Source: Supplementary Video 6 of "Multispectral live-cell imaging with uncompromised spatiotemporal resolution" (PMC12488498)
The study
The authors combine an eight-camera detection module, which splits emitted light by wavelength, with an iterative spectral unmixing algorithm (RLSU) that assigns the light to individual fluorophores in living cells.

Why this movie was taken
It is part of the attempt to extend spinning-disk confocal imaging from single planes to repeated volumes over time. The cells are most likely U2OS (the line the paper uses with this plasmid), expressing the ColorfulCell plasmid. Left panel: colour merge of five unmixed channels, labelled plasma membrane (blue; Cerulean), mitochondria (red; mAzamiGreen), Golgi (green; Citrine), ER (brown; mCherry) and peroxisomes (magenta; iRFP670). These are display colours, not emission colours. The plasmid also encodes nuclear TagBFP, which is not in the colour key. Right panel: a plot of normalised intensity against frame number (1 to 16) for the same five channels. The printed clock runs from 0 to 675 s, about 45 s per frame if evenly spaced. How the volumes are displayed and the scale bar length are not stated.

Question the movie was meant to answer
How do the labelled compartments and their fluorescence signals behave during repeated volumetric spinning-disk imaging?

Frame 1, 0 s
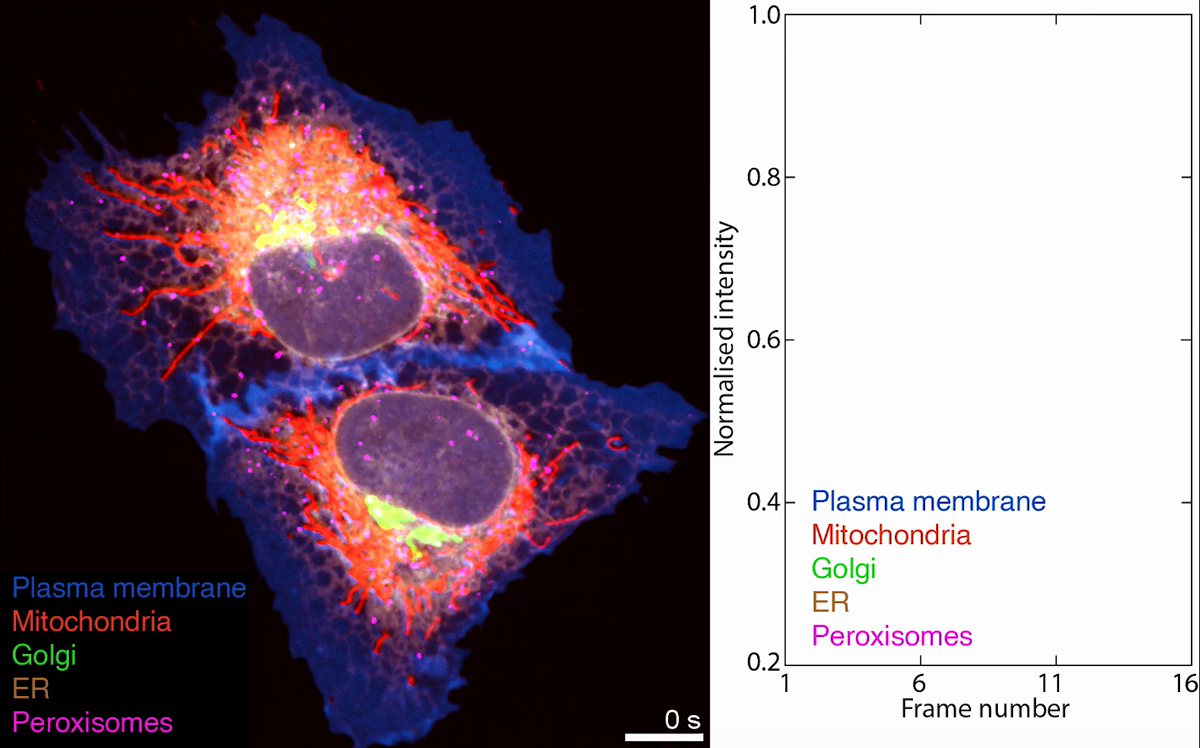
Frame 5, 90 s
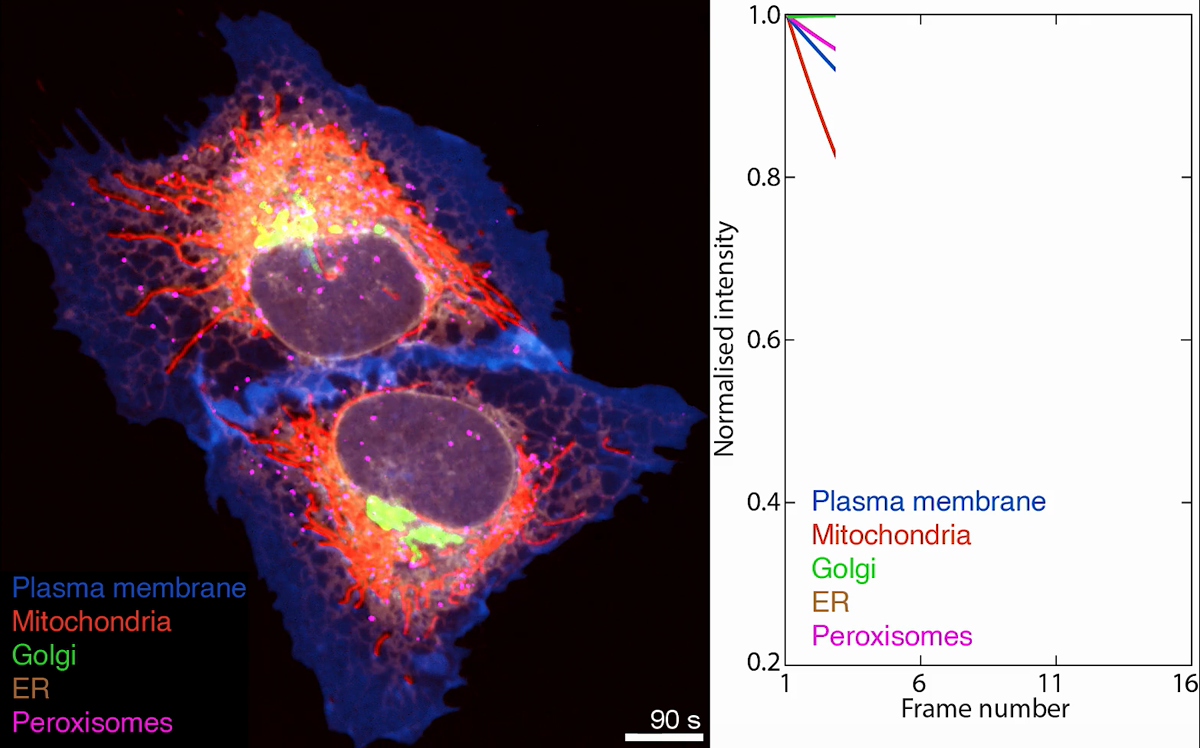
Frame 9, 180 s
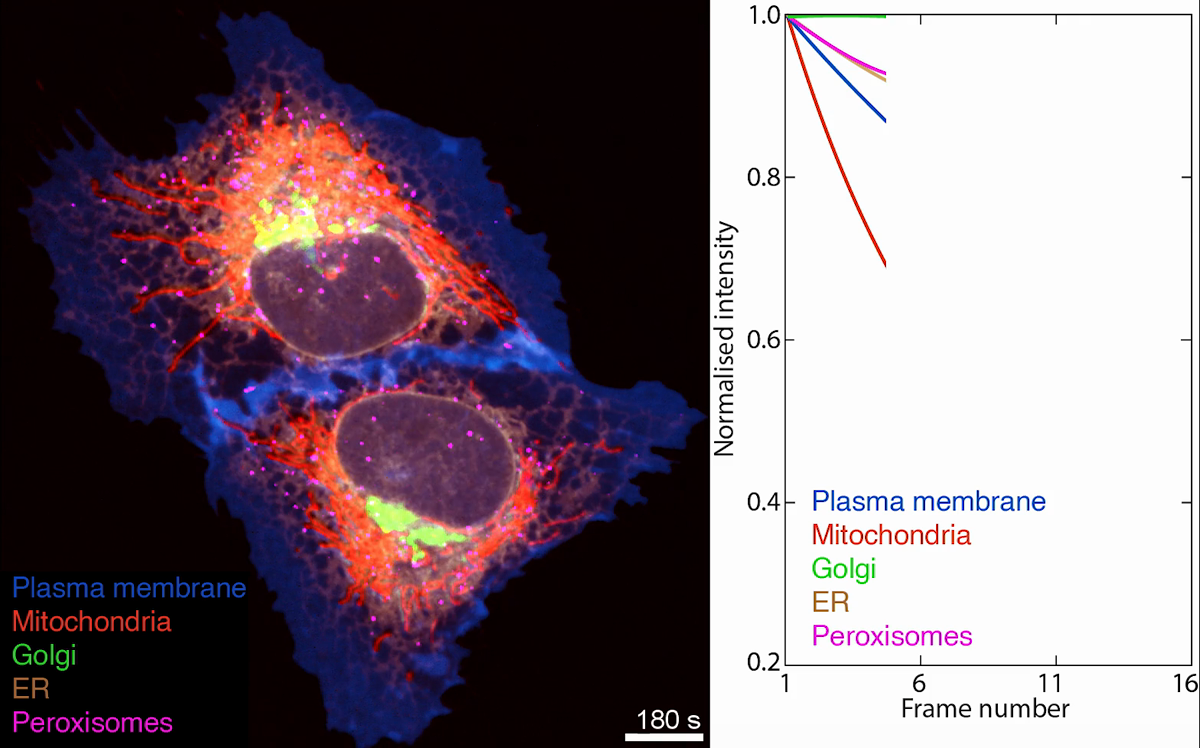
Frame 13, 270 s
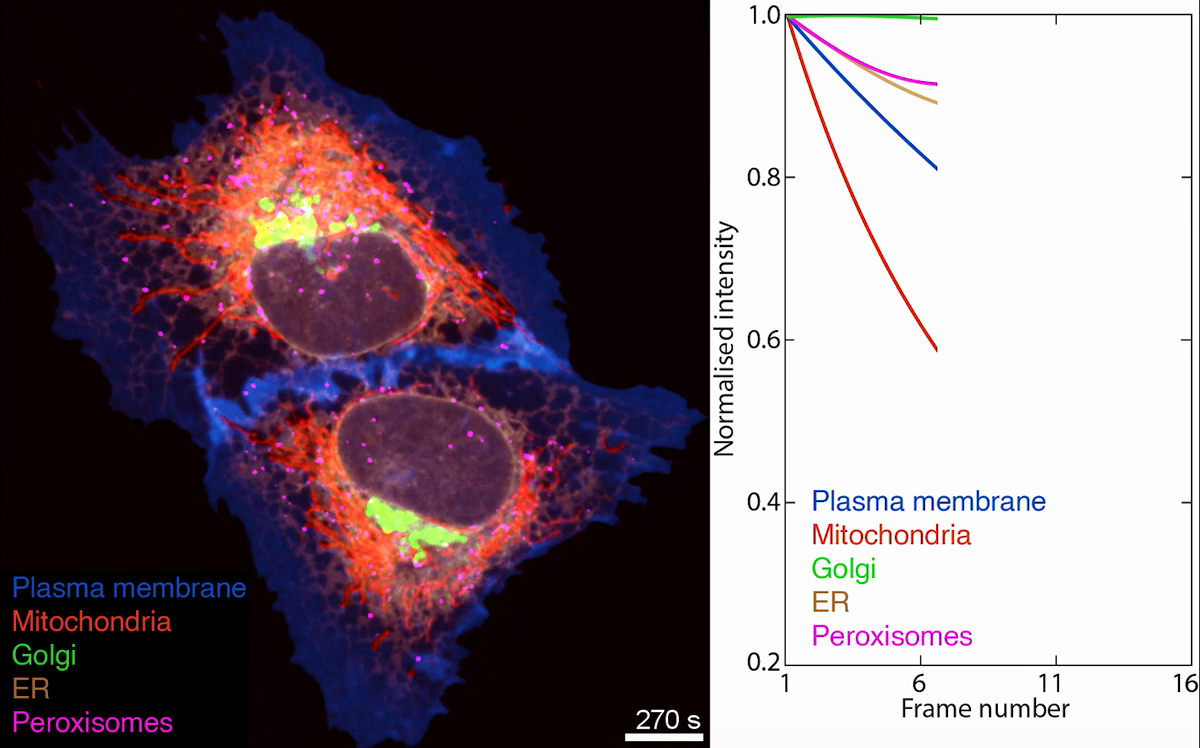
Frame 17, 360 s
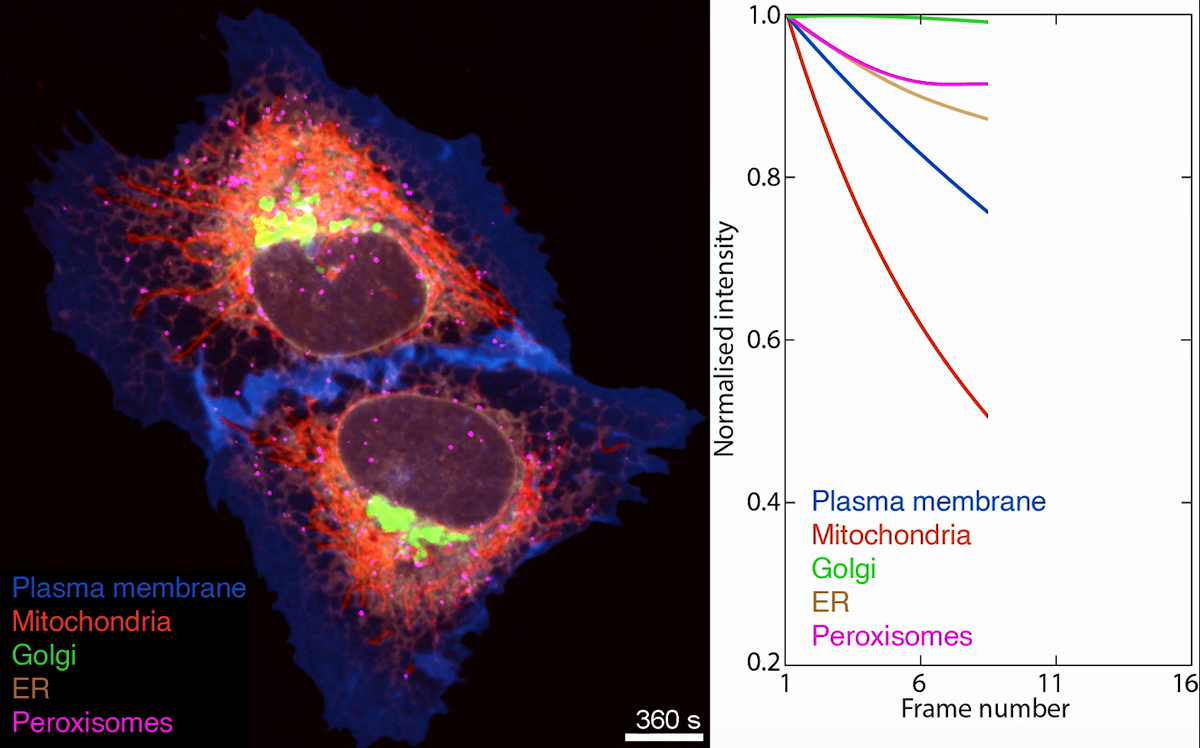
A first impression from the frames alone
A Golgi strand, a membrane-marker streak and a mitochondrial loop share one stable site over the nucleus. Seen: a thin strand runs from the Golgi over the upper nucleus toward a compact mitochondrial loop. In the close-up a faint mixed Golgi and membrane-marker streak seems to be there already at 0 s, so the Golgi may not have 'sent it out' by 90 s as my earlier note said. The strand thins, is patchy by 360 s and is broken by about 540 s, leaving a small Golgi element beside the loop. The loop stays at the same place on the nucleus throughout. Known: nuclei can carry grooves or invaginations that hold cytoplasm and organelles. Inference: a groove could trap all three compartments. Alternatives are a membrane-marker tubule or recycling compartment near the centrosome, a primary cilium, or unrelated organelles stacked above the nucleus in a projection.

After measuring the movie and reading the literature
A Golgi thread advances, then breaks up
Over the nucleus of one cell, a patchy Golgi thread advances about a micrometre beside a mitochondrion in the first two to three minutes and then breaks up, leaving a small Golgi bead near a mitochondria-containing knot, while a separate round membrane-marked body moves away; the movie cannot show whether a groove in the nucleus is involved.

The tests that would decide the groove idea could not be run: there are no XZ or YZ sections, no lamina, centrosome or cilium marker, and no separate channels. Supplementary Fig. 23, cited for this experiment, was not supplied. What follows rests on one strand in one of two cells.

Over the upper nucleus there is a small group of organelles: a Golgi-coloured strand, a blue membrane-marker-like body and a knot joined to mitochondrial arms. All are present at 0 s, as the reader suspected. But they do not share one stable site.

The strand advances about 7 px (about 1 um if the bar is 10 um) in the first 135 s, beside a mitochondrial filament, then stops. It was patchy at 0 s, most continuous at 90 s, fluctuated, and had lost its middle by 495 s; a Golgi bead remained. Either a tubule lengthened, or a bead slid forward with a thin tail. The earlier note that the Golgi sent something out was therefore partly right. The blue part is a separate rounded body that moves 19 px toward the Golgi edge. The knot keeps its shape, drifts with texture on its left, and by colour is probably not mitochondria alone. Bead and knot are 12 px apart at 180 s and 14.5 px at the end, so contact is not shown and docking is weakened.

A groove can be neither shown nor excluded. Nuclear colour between the arms is not clearly reduced, but a projection could hide that, and I had no known groove as a control. Dent measurements were contaminated by the strand. Peroxisomes and a mitochondrial rod also lie over the nucleus elsewhere, which favours plain overlap.

A second advancing and breaking strand was found in 0 of 5 other movies, from sampled frames. Golgi and ER over a nucleus recur in 1 of 5, Video 3. The lower nucleus here has no strand.

The source text uses this movie for bleaching and phototoxicity; Figs 3, 4 and 5 show other cells, with Golgi fission in 5d. The nearest opened paper describes Golgi tubules lengthening and breaking in drug-treated cells; Golgi vesicles at mitochondria in U-2 OS and nuclear folds are also known. What remains is one ordinary-looking event at an unusual place, in an illuminated and possibly stressed cell. XZ and YZ views of the unmixed volumes at 0, 135, 315 and 675 s would settle it.

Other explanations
1. Nuclear groove or pocket (about 25%). For: persistent knot moving with left-hand texture; ER- or Golgi-like colour in the knot; step in the nuclear margin near the blue body; bright ER lines over a nucleus in Fig. 5a,b. Against: nuclear colour between the arms is within the range of reference patches or nearly so (540 s: 80/33/54 and 72/26/42 against 73-95/26-41/40-52), though a projection could hide a lane; the blue body leaves; the bead-knot distance grows. Dent measurements were contaminated.
2. Unrelated organelles stacked at different depths (about 30%; overlaps the best explanation). No z data; the 12-14.5 px spacing does not require contact.
3. Unmixing or display artefact for strand or blue body (about 10%). Blue dips occur at red mitochondria, so hues are not clean. Against: coherent motion of each.
4. Primary cilium (about 3%). Against: Golgi colour, break-up, bead. No cilium marker.
5. Photodamage as cause of break-up: the authors report phototoxicity in this experiment. Untested; no unexposed control.

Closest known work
Nearest: PMC4530959 (passages opened): live Golgi tubules elongate, retract, swell at tips and undergo fission. Same shape changes; differs in drug-treated NRK cells and no mitochondrial or nuclear site. What is left as new is only the place: one strand over one nucleus ending near a knot.
PMC12488498 (source, opened): Golgi fission/fusion and multi-organelle proximity in the same plasmid system, other cells.
PMC10095118 (passages opened): in live U-2 OS, Golgi-derived PI4P vesicles contact mitochondria for at least 10 s and mark division; here neither contact nor division is shown.
PMC9243388 (passages opened): review of nuclear folds and stable double-membrane invaginations; would cover the groove reading.
PMC4579783 (opening passages only): endosomes of limited mobility at the nuclear envelope in MG63 cells; here the blue body moves 19 px.
PMC5362417, PMC8363911, PMC7563309 (abstracts in search only): late endosomes in nuclear invaginations; here the blue body leaves.

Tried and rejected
Rim phase correlation suggested the nucleus moves with the knot; the contour also changes shape and landmarks barely move, so it was replaced by local texture matching, in which only the left patch matches well. Nuclear segmentation and hull dent depth were unstable and swallowed the strand; the margin trace did the same. The nuclear-colour test for a groove found nothing; no known groove was available as a positive control, so it does not exclude one. Knot decay is limited by likely clipping before 360 s, and the rod control (0.75) removed most of the apparent difference. Blue holes at mitochondria were not used because display or unmixing can make them. No calls remained for a drift-corrected tip kymograph or full-length tracking in the other movies.

